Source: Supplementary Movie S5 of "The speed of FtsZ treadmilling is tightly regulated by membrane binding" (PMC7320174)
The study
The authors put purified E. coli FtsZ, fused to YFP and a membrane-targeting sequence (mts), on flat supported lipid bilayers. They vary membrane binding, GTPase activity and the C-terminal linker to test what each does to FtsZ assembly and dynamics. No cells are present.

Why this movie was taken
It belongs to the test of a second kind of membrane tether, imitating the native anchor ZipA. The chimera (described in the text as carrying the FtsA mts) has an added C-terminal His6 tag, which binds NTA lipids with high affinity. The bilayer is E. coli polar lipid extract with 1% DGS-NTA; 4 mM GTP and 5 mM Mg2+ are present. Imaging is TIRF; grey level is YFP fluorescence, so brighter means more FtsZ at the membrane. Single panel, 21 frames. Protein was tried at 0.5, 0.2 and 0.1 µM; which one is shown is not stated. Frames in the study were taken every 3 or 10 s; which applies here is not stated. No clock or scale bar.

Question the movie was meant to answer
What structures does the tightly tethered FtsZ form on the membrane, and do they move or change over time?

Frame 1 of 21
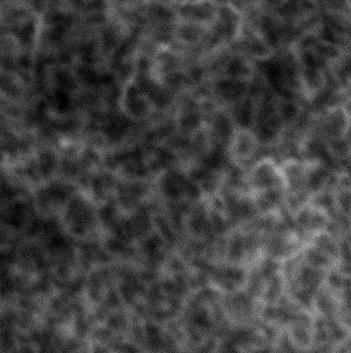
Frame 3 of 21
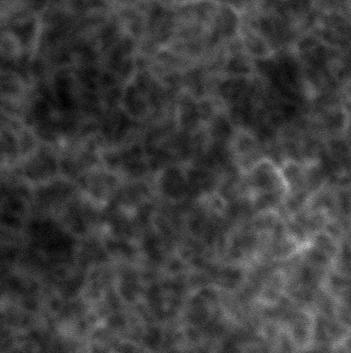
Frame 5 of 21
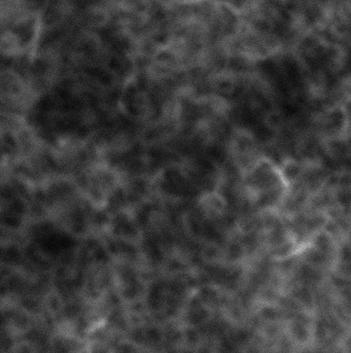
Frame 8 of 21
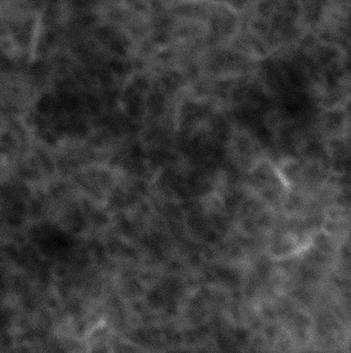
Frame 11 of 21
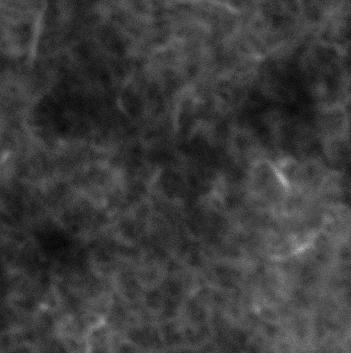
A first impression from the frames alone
The loop mesh dissolves into a near-uniform FtsZ layer while most protein stays on the membrane. Frame 1 shows many small loops and arcs with clear lumens. By frames 8-11 most have merged into a diffuse layer, and a few bundles stand out. The notes' measurements give over 40% loss of mesh contrast against about 9% loss of mean fluorescence. FtsZ is therefore probably not leaving but changing order: shortening into unresolved pieces, packing until loops overlap, or becoming mobile within a frame. The usual account of more FtsZ-mts on the membrane runs from rings to bundles; a loop mesh giving way to a structureless layer plus a few bundles is less expected. The cause is inferred. A non-FtsZ background could mask real loss, and exposure differences or defocus could contribute.

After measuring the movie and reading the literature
FtsZ loop mesh blurs into an even layer
In one movie, tightly tethered bacterial division protein FtsZ loses its fine loop mesh within 21 frames while overall brightness hardly changes, which bleaching or defocus alone does not explain; what causes it, and whether all the remaining light is bound protein, was not tested.

What could not be tested comes first. There is one movie of this construct, with no blank, raw intensity, dose series or exchange measurement. The change can be measured; its cause cannot.

FtsZ here carries an amphipathic anchor plus a His6 tag gripping NTA lipids. The movie opens on a mesh of loops and ends on a nearly even layer with a few bundles. Noise-free contrast falls in 48 of 49 tiles; whole-field relative contrast falls 41% while the mean falls 9%.

The 9% should not be read as protein retained. Noise halves over the first four frames, and a simulation of the compression puts the gain at 0.82 in frame 1 and 0.35 in frame 5, then roughly steady. The light or the grey scale changed early; temporal filtering is excluded. The steadier frames 5-21 still show a 29% loss of relative contrast with a 3% fall in mean. There, 47 of 49 tiles lose contrast, and in 38 the mean does not fall by more than 5%.

Defocus is rejected: fine coherent detail is kept while coarse mesh power falls. Dark patches do not brighten in frames 5-21, which argues against a rising haze.

The paper does mention the loss: early structures were later invisible "due to bleaching effects". It plots nothing over time; Fig. 4 has only snapshots. Bleaching alone fits poorly, since 23 of 49 tiles gain mean and contrast loss does not follow mean loss, noise moves the wrong way for a corrected fading movie, and none of the four other movies fades over 21 frames. But bleaching of a non-exchanging mesh with fresh protein filling in fits much of this. Several measurements count for it, or against crowding: inferred photons drift down about 15% after frame 5, noise-scaled mesh amplitude falls from 32 to 19, dark patches do not fill, and the arch fades as much as the mesh (0.73 against 0.74). Only 2 of 4 bundles hold their contrast.

I still favour crowding and local reorganisation, at about 45%, over bleaching with replacement at 30%. Loss of rings at high surface density is known for the parent protein (PMC5979038), and tethered FtsZ forms dense layers by AFM (PMC6566678). What remains new is small: this tether, this speed, and contrast lost at nearly constant mean. "Static" may also be too strong, as correlation with frame 1 falls to 0.29 against 0.59-0.96 elsewhere, although fading and noise contribute. A dark interval, a blank and raw intensities would decide it.

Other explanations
1. Photobleaching (about 30%, chiefly a bleaching non-exchanging mesh with fresh protein filling in). This is the authors' cause. For: inferred photons fall about 15% after frame 5; walls and the arch (0.73) fade; tightly held protein exchanges little. Against bleaching ALONE: 23 of 49 tiles gain mean and contrast loss does not track mean loss; 2 of 4 bundles keep contrast; noise gain falls early, where correcting a fading movie would raise it; stated exposure is 0.05 s per frame, about 1 s in all; S1, a static-ring mutant, keeps contrast (10.8 to 10.6 over 21 frames). Display scaling of S1 is unknown, so this control is not decisive.
2. Shortening into unresolved pieces, or faster motion (about 15%). For: correlation with frame 1 falls to 0.29 at lag 20, against 0.59-0.96 in S1-S4; lower signal-to-noise and the fading itself add to this. Direct evidence: none.
3. Optics, background or display (about 10%). Blur is rejected by spectrum and bundle width; rising haze by dark patches; temporal filtering by simulation. A linear rescale cannot change contrast tile by tile at steady gain, but an undocumented non-linear or local processing step cannot be ruled out.

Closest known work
Nearest: PMC5979038 (opened). Parent FtsZ-YFP-mts: protein keeps accumulating after rings close; rings need intermediate density; a dense static network appears at about threefold higher density. Same: rings give way at high surface density. Differs: no His6 tether, tens of minutes, resolved packed filaments. LEFT AS NEW: only that the His6-tethered mesh loses contrast within 21 frames at nearly constant mean signal.
PMC6566678 (opened): covalently attached FtsZ by AFM; dense layer with tight attachment; with looser attachment filaments lose definition, bundle, and later disappear. Differs: N-terminal attachment, AFM, hours.
PMC6016244 (opened): sZipA-His6 on DGS-NTA, swirls at 0.5-1%, straight aligned filaments at 10%. Differs: separate tether, no mesh-to-layer course.
PMC7320174: source, opened.
PMC5651908: abstract only; FtsZ binding to ZipA beads beyond a monolayer.

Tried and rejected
Defocus, drift, saturation. Kalman or running average, with simulated positive controls. Uniform haze rising late, by dark patches. My own earlier claim that bundles persist or grow: narrowed to 2 of 4, since the arch fades as much as the mesh. First JPEG simulation had a wrong quantisation table, discarded; the corrected one reproduced frame-1 noise. Raw photon-transfer slopes overstate the gain change because compression suppresses weak noise. High noise correlation in S1 is consistent with its burned-in clock and scale bar. Ridge and lumen masks from frame 1 suffer regression to the mean, so tiles and local percentiles were used.

